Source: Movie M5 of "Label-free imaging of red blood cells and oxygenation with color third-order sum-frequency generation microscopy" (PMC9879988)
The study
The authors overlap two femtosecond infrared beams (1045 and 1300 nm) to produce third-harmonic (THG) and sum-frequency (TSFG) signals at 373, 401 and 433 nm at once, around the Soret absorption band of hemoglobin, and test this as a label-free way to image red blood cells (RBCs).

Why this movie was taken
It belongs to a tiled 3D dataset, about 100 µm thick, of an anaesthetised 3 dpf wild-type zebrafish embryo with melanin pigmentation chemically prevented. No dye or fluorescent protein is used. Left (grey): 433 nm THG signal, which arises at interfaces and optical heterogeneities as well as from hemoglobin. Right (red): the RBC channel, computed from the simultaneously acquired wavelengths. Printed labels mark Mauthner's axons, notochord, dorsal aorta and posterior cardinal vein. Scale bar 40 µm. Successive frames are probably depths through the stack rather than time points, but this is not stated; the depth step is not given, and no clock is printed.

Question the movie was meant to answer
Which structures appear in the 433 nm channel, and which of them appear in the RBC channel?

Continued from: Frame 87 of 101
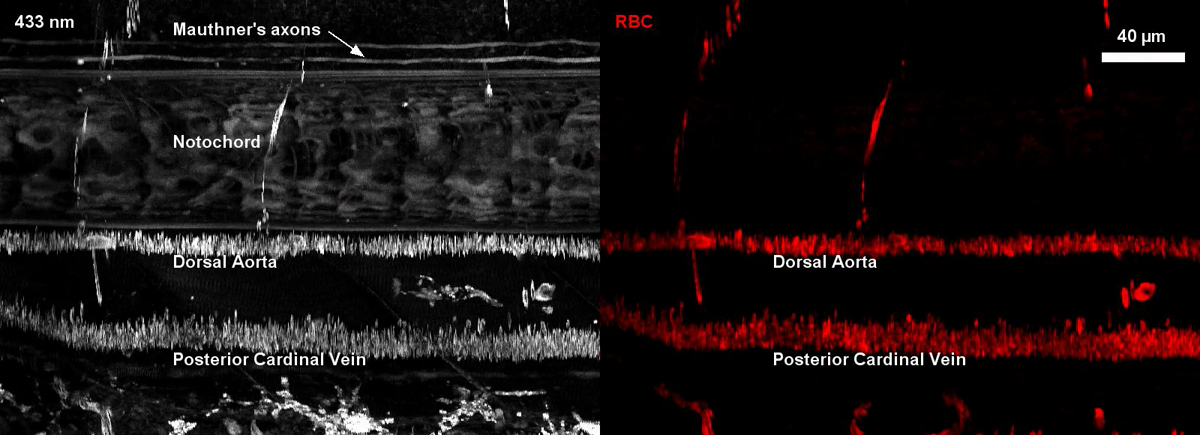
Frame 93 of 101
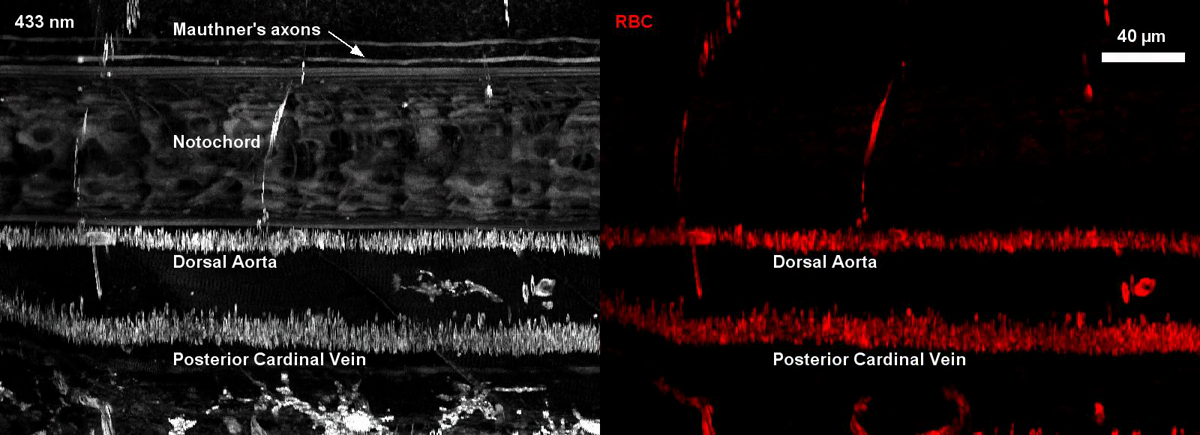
The circulation shows no biological change: the ring-shaped erythrocyte, its narrow neighbours and the red-cell marks along both great vessels persist. The return swing continues at the same slow, steady rate. The two Mauthner axons separate slightly more, and the aorta moves closer to the notochord's lower border.

The irregular 433 nm-bright body shifts with the aorta, vein and ring-shaped cell, so it probably lies at a similar depth, in the tissue between the vessels. That makes a superficial pigment cell in the skin less likely, although a deeper iridophore or lipid-rich tissue remains possible. In zebrafish of this age, the space below the aorta also holds the developing thoracic duct, a lymphatic vessel. A slow erythrocyte there could lie in such a vessel, but that is a guess: a lymphatic wall is not resolved, and hemoglobin alone does not tell which compartment a cell occupies.

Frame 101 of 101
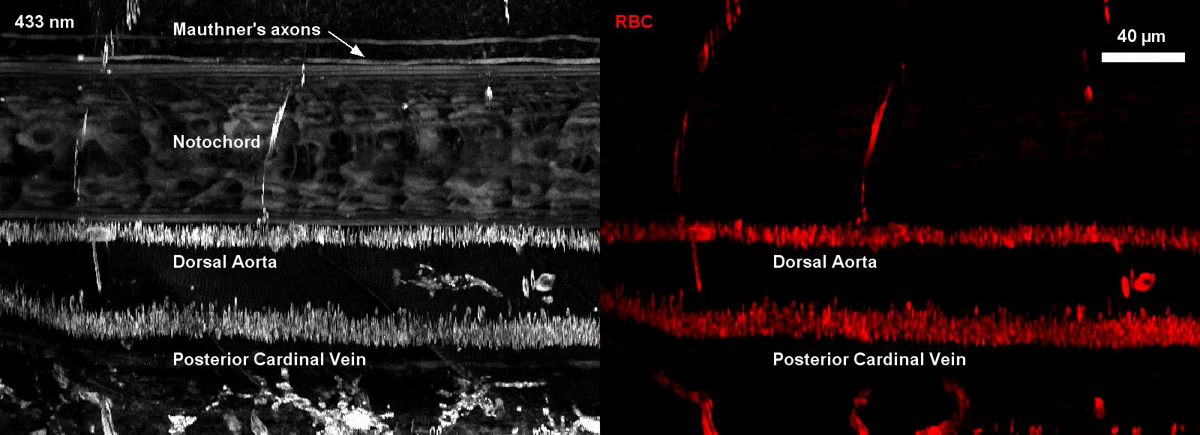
The circulation ends the movie without any biological change. The same erythrocytes and red-cell marks persist while the view finishes its return swing, bringing the aorta against the notochord's lower border and moving the upper Mauthner axon a little further from the lower one.

Two details bear on the ring-shaped erythrocyte. A short RBC-positive spur seems to leave the aorta's lower edge close to it, but that spur was hidden behind the aorta's band during the middle of the swing. It therefore shifts less than the aorta and probably lies at another depth, so its apparent origin may be overlap rather than a branch. A faint mark between the ring-shaped cell and the vein shifts with the vein throughout and could belong to a small vessel there. Leakage or a lymphatic remains possible.

The question now has a clear answer. At 433 nm the axons, notochord, irregular body, tissue below the vein and blood all appear, along with faint striated muscle crossed by oblique myosepta around the great vessels. The RBC channel keeps the aorta, vein, presumed segmental vessels and isolated erythrocytes, with only a faint notochord residue. It locates hemoglobin-rich cells, but these frames do not measure flow or oxygenation.

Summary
The trunk of this 3 dpf zebrafish pairs an escape circuit and a stiffening rod with a closed circulation. The Mauthner axons run in the spinal cord above the notochord. Beneath it lie the dorsal aorta, which is known to carry blood tailward, and the posterior cardinal vein, which returns it. Thin vessels beside the notochord are probably intersegmental, and segments above the cord that shift with the great vessels are probably their far-side counterparts.

No biological change appears in frames 1-101; no clock is printed, so these are not times. The same erythrocytes and vessel segments persist throughout. The two axons converge from about 10 µm apart in frame 1 to about 3 µm at frame 35, overlap along most of their length in frames 44-57, and are separate again by frame 66, while the great vessels move away from the notochord and back. The swing turns at about frame 51, and frame 101 matches frame 1. This fits a rocking projection of one recorded volume better than successive depths or times. Narrow marks packed across the aorta and vein suggest that red cells were flowing during acquisition, but flow itself cannot be followed.

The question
The movie answers it clearly for the main structures, in every frame. At 433 nm the Mauthner axons, notochord cells and borders, aorta, vein, thin segmental vessels, isolated erythrocytes, an irregular body between the great vessels and bright branching tissue below the vein all appear, with faint striated muscle and myosepta. The RBC channel keeps the aorta, vein, segmental tracks, isolated cells and a few segments below the vein. It loses the axons, muscle and irregular body, and leaves only a faint notochord trace. Frame 1 shows this best, and frame 57 shows that it survives a change of view. The small RBC-positive segments are identified only in part, because vessel walls are unresolved.

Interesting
A ring-shaped erythrocyte with narrow neighbours lies between the aorta and vein. Its dark centre fits a nucleus, and its sharp outline suggests little movement during scanning (fairly confident). It could occupy a poorly perfused or far-side branch, a lymphatic or tissue after leakage (unsure). Time-lapse imaging in fish with labelled blood and lymphatic endothelium would distinguish these.

The irregular body beside it is bright at 433 nm without appreciable RBC signal, so it is unlikely to be blood (fairly confident). It could be an iridophore or lipid-rich tissue (unsure); the same study's movie of pigmented cells shows similarly bright, granular, branching cells that the RBC channel also rejects. Reflected-light imaging, a lipid dye, or mutants lacking iridophores would test this.

Red cells form narrow marks across both great vessels, whereas thin vessels show longer stretches and gaps. This could reflect different flow speeds and directions relative to the scan, and sparse red cells in thin vessels (moderately confident). Rotating the scan direction, fast line scans, and imaging after briefly stopping the heart would separate motion from cell shape and spacing.

